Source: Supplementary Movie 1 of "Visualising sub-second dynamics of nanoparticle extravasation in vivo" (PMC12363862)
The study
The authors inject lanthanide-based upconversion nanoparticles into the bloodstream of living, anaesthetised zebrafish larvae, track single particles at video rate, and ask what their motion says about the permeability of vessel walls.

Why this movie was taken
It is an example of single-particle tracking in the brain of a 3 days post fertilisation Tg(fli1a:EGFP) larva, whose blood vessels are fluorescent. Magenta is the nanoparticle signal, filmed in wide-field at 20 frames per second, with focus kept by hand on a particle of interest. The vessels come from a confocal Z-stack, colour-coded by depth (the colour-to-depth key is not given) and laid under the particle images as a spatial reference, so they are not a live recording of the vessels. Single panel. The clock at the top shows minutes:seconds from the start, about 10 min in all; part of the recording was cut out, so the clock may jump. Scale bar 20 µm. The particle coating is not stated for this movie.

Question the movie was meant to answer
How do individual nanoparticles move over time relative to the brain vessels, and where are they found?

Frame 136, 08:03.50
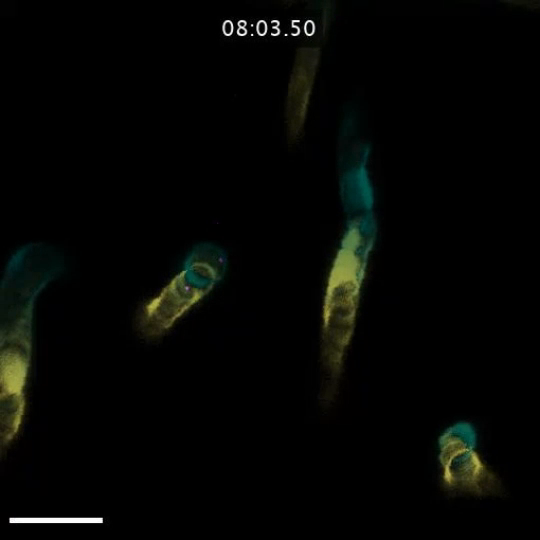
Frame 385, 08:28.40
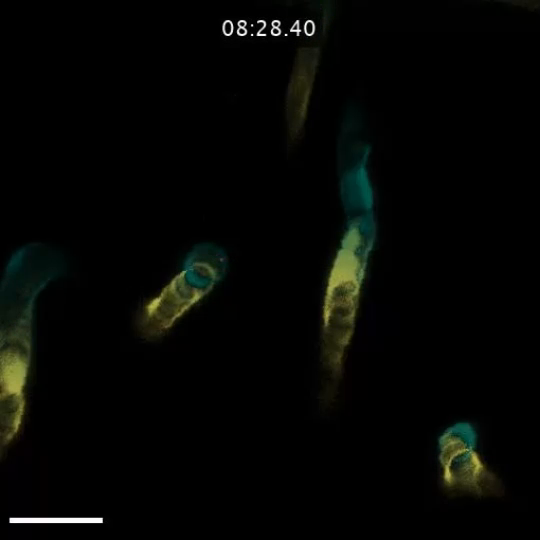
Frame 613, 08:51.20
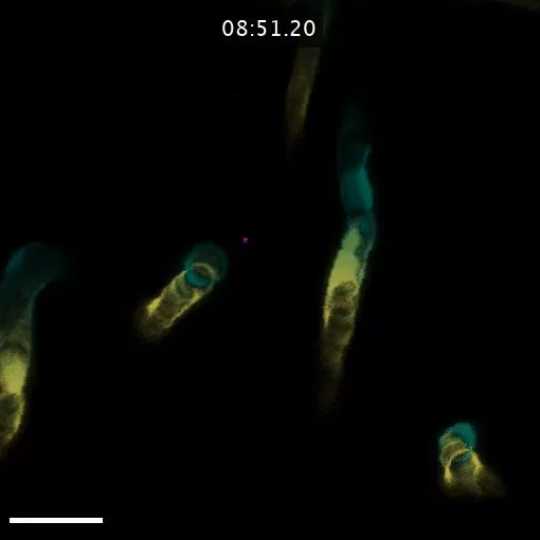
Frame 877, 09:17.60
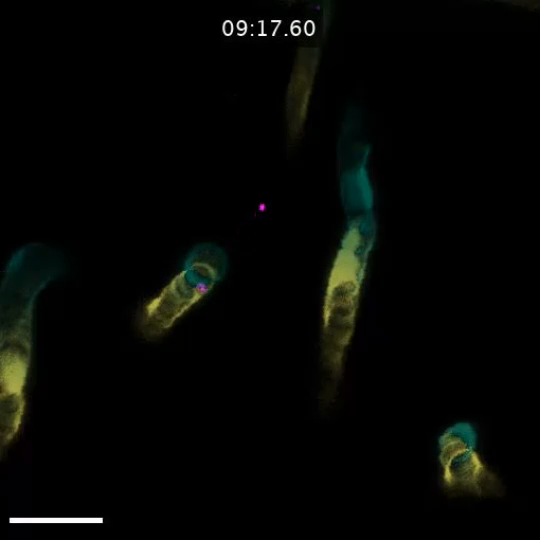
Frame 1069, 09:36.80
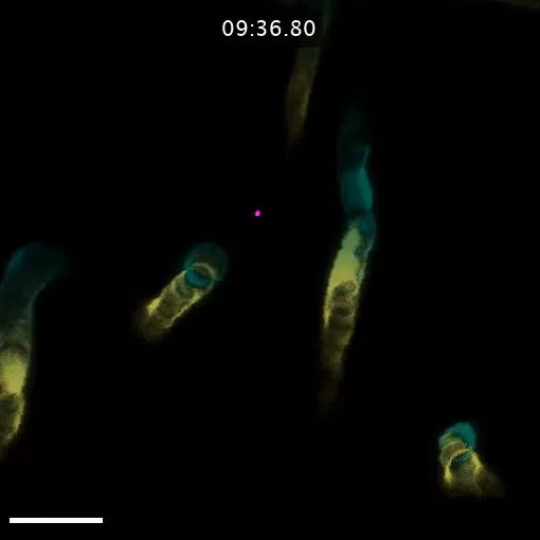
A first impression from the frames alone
One nanoparticle dwells at the vessel rim, then leaves in seconds and ends about 12 µm outside the mapped wall. Seen: the particle is held at the rim from 07:59.90, creeps from about 08:38, sets off at 08:47.30, is about 5 µm outside by 08:51.20 and about 12 µm outside by 09:17.60, with no break in its path. Known: brain endothelium should retain or exclude most particles at this age. Inference: a long hold followed by a quick exit suggests that release, not arrival at the wall, is the slow step. The hold could be in an endothelial vesicle, the basement membrane or a perivascular pocket. The movie does not show when the particle passed the endothelium, and the vessel map is not live.

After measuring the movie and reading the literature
Nanoparticle waits at brain vessel, then leaves quickly
In a young zebrafish brain, one injected nanoparticle lingered at a capillary wall and then moved about 5 µm out in a few seconds and about 12 µm out within half a minute, which is the event the source paper itself plots as its main example.

The mechanism cannot be tested here: no membrane, endosome or basement-membrane label was live, and arrival was not filmed. What can be tested is the motion of one particle in one event, and it is as the reader described.

A nanoparticle injected into the blood of a 3-day-old zebrafish sits at the end of a brain capillary. It is confined to about 0.24 x 0.10 µm (s.d.), with an MSD exponent of 0.27-0.43, creeps about 1 µm along the rim, and then runs 6.7 µm almost straight in 4.2 s. It is 4.8-5.8 µm outside the mapped wall at 08:51.2 and 12.0-12.9 µm outside at 09:17.6. Footprints of circulating particles exclude a drift of that size, but they wander by 1.4 µm even in the best vessel. Which side of the wall the particle occupied during the hold is therefore open.

Three details qualify the account. It begins on or just outside the rim and shifts inward during the cut. It leaves in two moves with a 17 s pause. It then shuttles along a short line for the last minute.

Transcytosis is the best explanation: at this age junctions work and vesicular transport is high. The main rival is a particle already across and held in basement membrane, which also fills with tracer at this age. "Release rather than arrival is the slow step" goes beyond the evidence: arrival was seen in 0 of 1 events, and tracks were selected from particles already at walls.

The event is the paper's own leading example, plotted in Figure 2a,c-e as confined Phase 1 and directed Phase 2, with 5 more brain events in Figure 4 and pooled data in Supplementary Figure 1. A similar sequence occurs in 1 of 3 other movies opened, though its track is broken. The trunk movie was not tracked well enough to serve as a control. In mice, targeted liposomes likewise slow at venule walls and then advance.

Little is left. The movie clock and Figure 2c differ by a constant factor of about 1.31, read by eye at five landmarks, so speeds are uncertain by about 30%. In Movie 3 a second spot rests 0.59 µm from an earlier particle's pause, but a 30-frame gap leaves its identity unsecured. That is a lead for the raw data, not a finding.

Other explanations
1. Already across, held in basement membrane or a perivascular pocket, then freed (about 30%). For: starting position; basement membrane fills with tracer at 3 dpf. Against: later lies 0.4-1.7 µm inside the projected wall, but within the registration error. No test possible without a label.
2. Carried in or along an unlabelled cell process or fine sprout (about 6% as the whole explanation). For: narrow path and shuttling. Against: no vessel colour on the path, though compression would hide a faint process.
3. Drift, focus or registration artefact for the whole exit (about 2%). Against: no vessel footprint shifts by the 14 µm required in one direction.
4. Leak between cells (about 2%). Against: long hold, exponent 1.67; the paper's trunk exits are faster and random.

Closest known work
Nearest: PMC12363862 (opened), the source paper: same event, phases and transcytosis reading. It does not state that release is rate-limiting, and neither can this movie.
PMC8257611 (opened, passages): mouse two-photon imaging; targeted liposomes slow at venule walls and, once across, move rapidly into perivascular space and brain. Differs: adult mouse, targeted liposomes, entry at venules with little at capillaries.
PMC6726461 (opened, passages): zebrafish at 3 dpf, high transcytosis and gold-filled basement membrane; no single-particle dwell.
Left as new: nothing in the finding itself; only the details listed (stepwise shuttling after Figure 2c ends, clock mismatch).

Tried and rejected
Corrected from my first draft: I had put lower-right footprint drift at 0.6 µm or less; over all windows it reaches 1.4 µm. "Apparently since the start" for the Movie 3 hold is withdrawn. Rejected: free diffusion for the exit (exponent 1.67, path nearly equal to net); brightness as depth (manual focus). Unconstrained linking in Movie 3 failed and was replaced by a fixed corridor, which assumes the route. One script ran out of memory.

